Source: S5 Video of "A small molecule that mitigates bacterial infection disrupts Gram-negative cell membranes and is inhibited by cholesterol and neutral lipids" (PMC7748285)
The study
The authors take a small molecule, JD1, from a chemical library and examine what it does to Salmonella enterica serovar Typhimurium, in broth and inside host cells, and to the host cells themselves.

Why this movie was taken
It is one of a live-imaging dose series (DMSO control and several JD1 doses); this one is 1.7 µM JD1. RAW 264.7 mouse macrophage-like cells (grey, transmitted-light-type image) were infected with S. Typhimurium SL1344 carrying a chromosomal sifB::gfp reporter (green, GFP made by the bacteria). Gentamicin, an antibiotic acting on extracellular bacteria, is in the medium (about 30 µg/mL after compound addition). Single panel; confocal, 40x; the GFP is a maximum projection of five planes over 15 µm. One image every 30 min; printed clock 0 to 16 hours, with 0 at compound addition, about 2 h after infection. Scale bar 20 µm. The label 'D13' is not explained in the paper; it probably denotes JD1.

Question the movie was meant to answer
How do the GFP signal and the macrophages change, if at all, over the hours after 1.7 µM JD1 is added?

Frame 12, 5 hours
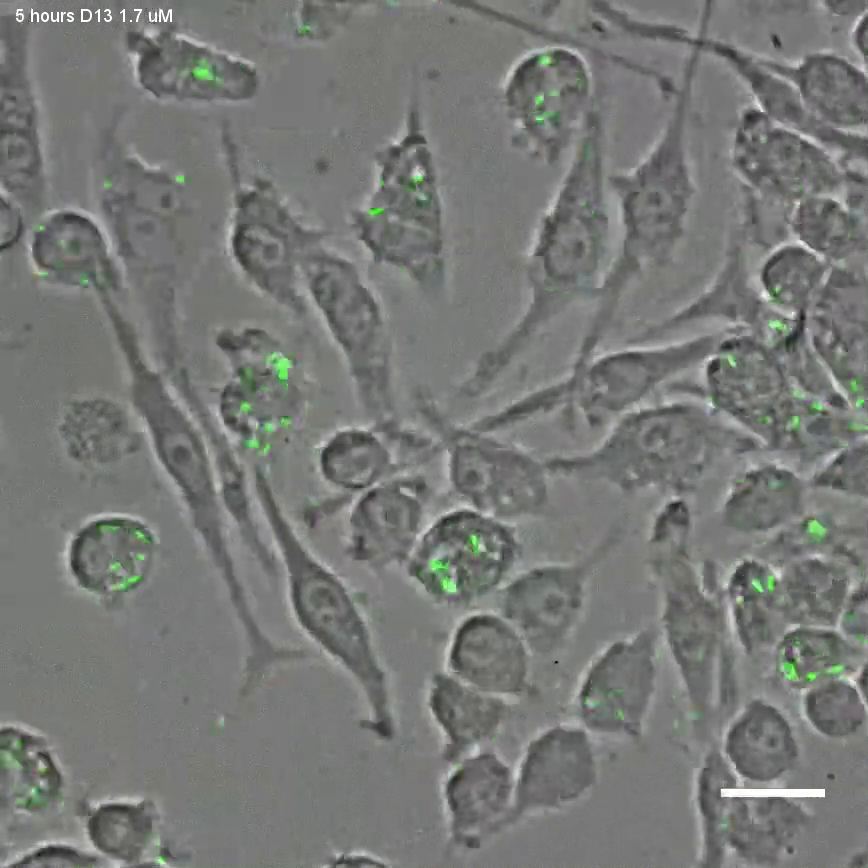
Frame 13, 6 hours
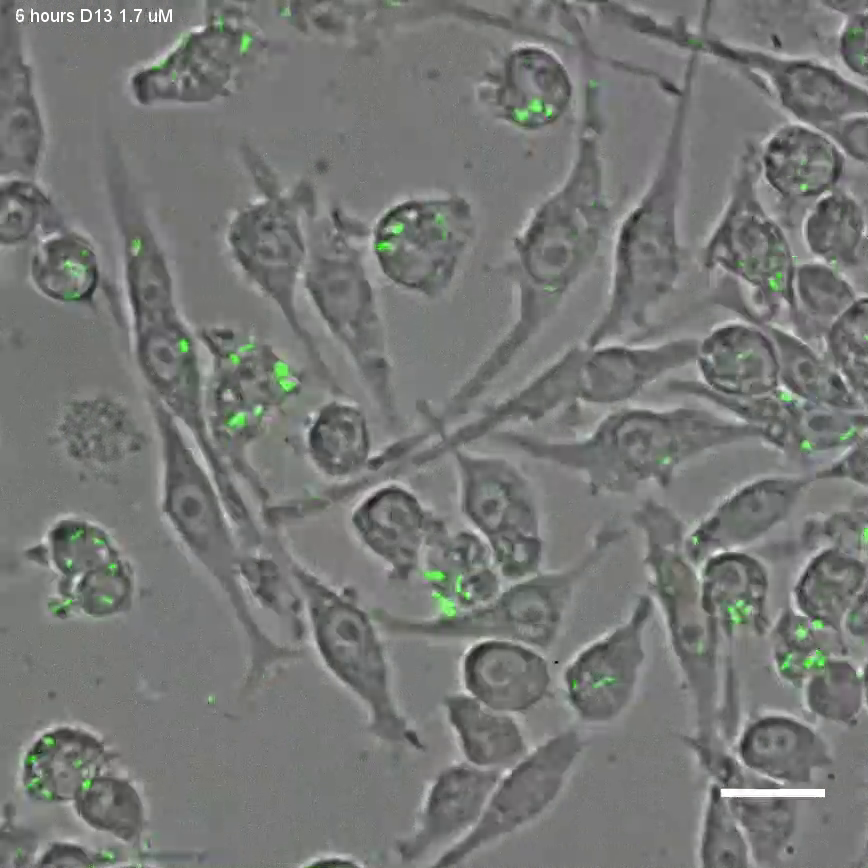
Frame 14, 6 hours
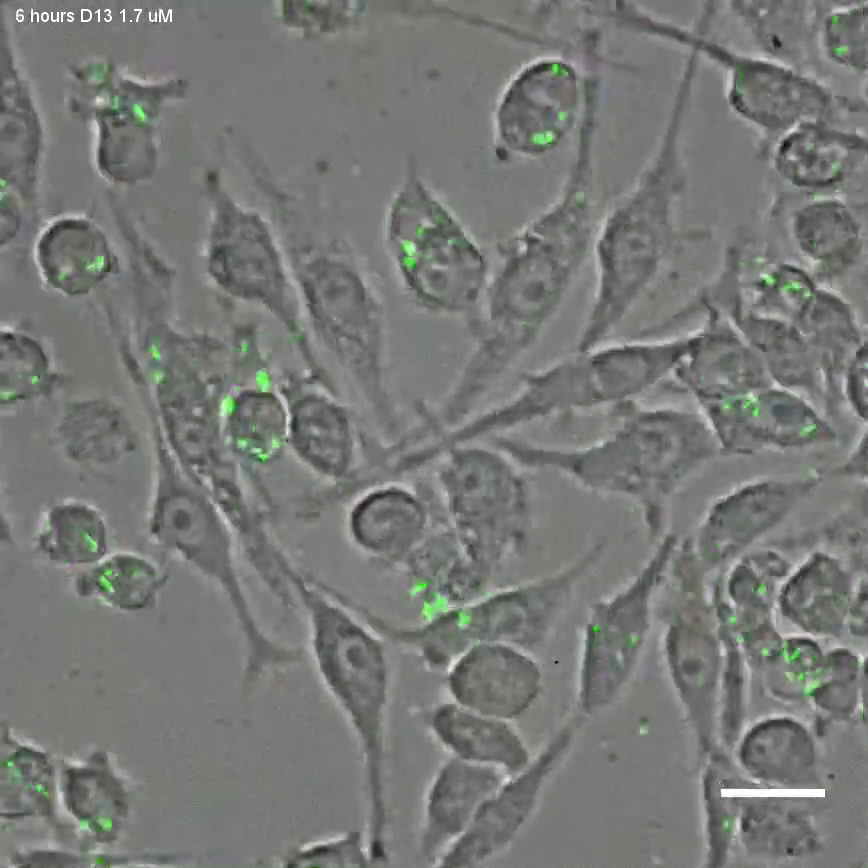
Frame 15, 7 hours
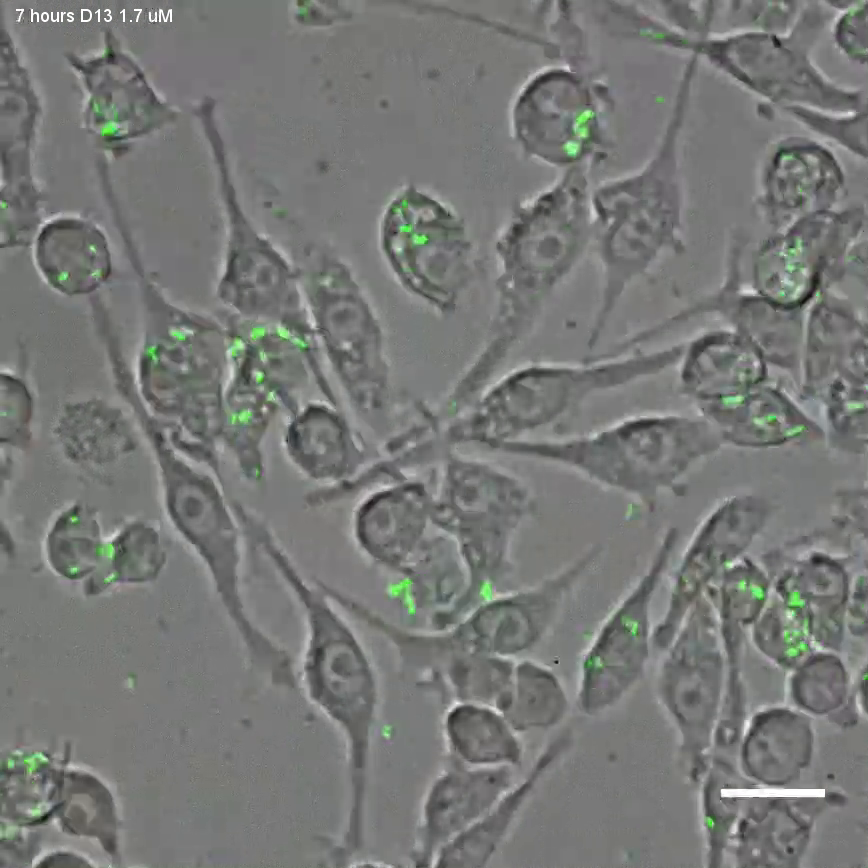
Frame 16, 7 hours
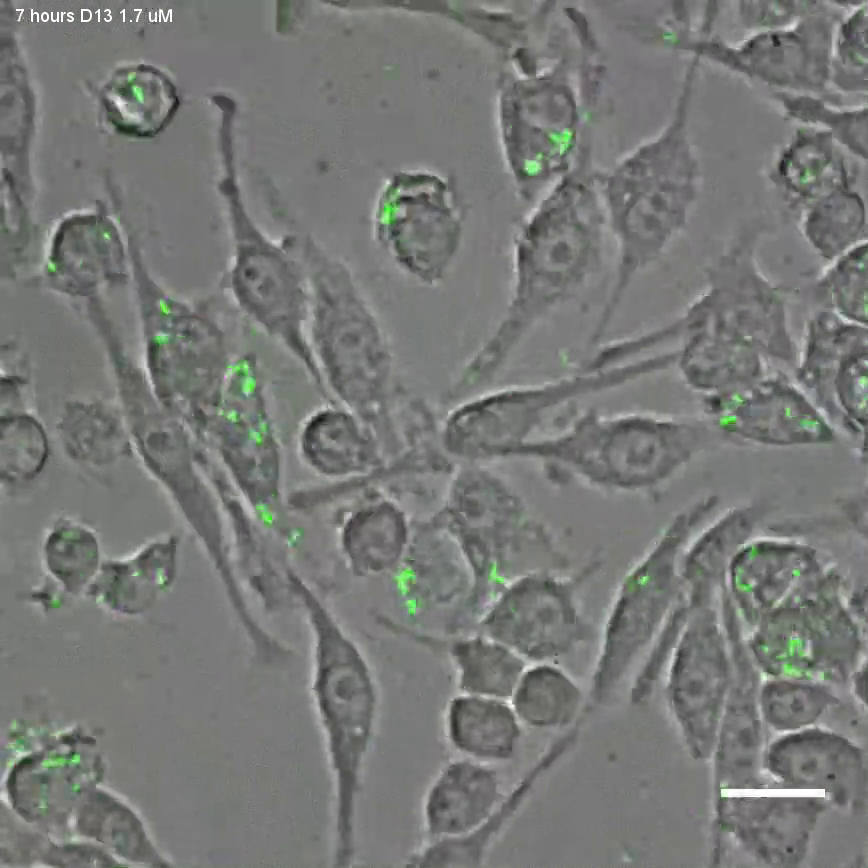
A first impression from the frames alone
One infected host lineage appears to lose most of its bacterial signal after dividing. Seen: at 5 h this round host carries many bright rods along its margin. At 6 h both daughters hold rods. From about 9 h the two cells lying there show only a few faint spots, and this persists to 16 h. Over the same hours the left-centre, top and right-hand infected cells keep bright rods, so uniform bleaching or reporter decay does not easily explain the loss. Both daughters inherited signal, so uneven inheritance does not explain it either. Inference: bacteria in this lineage were killed and degraded, were expelled, or switched sifB off, which would make JD1's effect heterogeneous between hosts. The notes describe the division but not this later loss. Unrecognised cell exchange or depth change is still possible.

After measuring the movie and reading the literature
One macrophage family loses its glowing Salmonella
In one of five dividing infected macrophages examined under the drug, the green bacterial signal in both daughters faded almost to nothing within about four hours, but the others did not clear fully and some undivided cells without the drug also faded, so this looks like ordinary cell-to-cell variation and its cause is untested.

What is missing comes first: no viability marker, second colour or raw z-stack is available, so killing, degradation and reporter shutdown cannot be separated, and only one lineage was measured to near-complete loss.

That lineage is real. An isolated macrophage at the lower left of the 1.7 uM movie fills with bright rods by 5 h, divides at 6 h, and both daughters carry rods. Over the next three hours the rods give way to shorter, fainter spots and disappear. Green excess falls from 41.7k at frame 12 to 1.1k at frame 20, about 97%, and stays low apart from small flickers up to 9.2k at frame 33. The rest of the field rises from 444k to 597k over the same frames, and focus is steady. Bleaching, focus and unequal inheritance do not account for it. The cells can be followed until the loss is complete; afterwards a third cell crowds in.

The contrast with neighbours is less sharp than the first reader suggested. The left-centre host largely keeps its signal, but the top host drops by more than half late, and the median field block is at 0.72 by frames 20-24.

Division is not shown to matter. Of five dividing infected hosts looked at under JD1, one cleared almost fully, one faded partly and had begun before dividing (0.56 uM), and three kept rods. The one DMSO dividing host tracked went from about 10k to 525k. Nor is JD1 shown to be required for a single host to clear: two undivided DMSO hosts with few spots lost them.

Gradual dimming in place suits bacterial death and degradation, by inference. Some bacteria may have been shed: green lies in fragments or just outside the cells at frames 13, 16 and 19, about a sixth of the starting signal at frame 19. Reporter shutdown remains open, and a reviewer of the paper raised it.

The paper plots the population version. Fig 1G shows the three highest doses peaking near 8 h and then sagging, and Fig 1D shows CFU falling. The passages read give no single-host trajectories. Live tracking elsewhere already shows that macrophages differ in whether Salmonella replicates, and related compounds lower GFP and CFU. What remains new is one traced lineage, an illustration rather than a finding.

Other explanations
1) Reporter off (sifB/SPI-2 shutdown): about 15%, not tested. For: virulence-induced reporter, and a reviewer raised this concern. Against: stable GFP should not vanish in 4 h without dilution or degradation (established knowledge). 2) Expulsion or loss in cell fragments as main cause: about 12%. For: rods in a process or fragment at f13, spot on a fragment at f16, spots just outside at f19; ring signal 6.8k at f19, about 16% of the f12 value. Against: ring signal is zero at f9-17 and the internal spots dim; drifting spots occur elsewhere. Material leaving between 30-min frames would be missed. 3) Focus, depth or display floor: about 4%. Cells stay in focus and later flatten with little signal; five planes over 15 um; but dim signal under the display floor cannot be excluded. 4) Division triggers clearance: about 4%; 3 of 5 JD1 dividing hosts retained rods and the DMSO one grew. 5) Photobleaching: rejected as sole cause, neighbours and the field total do not fall in step. 6) Uneven inheritance: rejected for this pair, both daughters carry rods at f13-14. 7) Identity swap: rejected for f12-20, not excluded later.

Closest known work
Nearest: PMC7748285 (source, passages and Fig 1 opened): same assay, population GFP and CFU loss; what is left is only the time course of one host lineage. PMC13349091 (passages opened): individual infected macrophages tracked live, only some support Salmonella replication; no JD1, no division, and clearing not addressed in the passages read. PMC6007937 (passages opened): same sifB::gfp screen, endpoint GFP and CFU. PMC9223311 (passages opened): D66, endpoint GFP and CFU loss read as killing. PMC9601186 (passages opened): JAV1/JAV2 lower GFP after 1.5 h and accumulate in acidic compartments. PMC3427505 (passages opened): heterogeneous susceptibility to infection, not clearance. PMC10478088 (abstract only): heterogeneous Listeria outcomes in macrophages. Searches on host division with intracellular pathogens gave no paper on Salmonella clearance after macrophage division; that is a limited search, not proof of absence.

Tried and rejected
Bleaching (rest of field total rises); focus change; uneven inheritance; identity exchange before frame 20; division as trigger (3 of 5 JD1 dividing hosts keep rods; DMSO host grows). Gain-6 green view saturated. Left-centre and top ROIs were interpolated and sometimes miss the cell. Lower-left corner host: 224-480 px through frame 23 (f13-23), then 0-212 px, but it sits at the edge and is not interpretable.

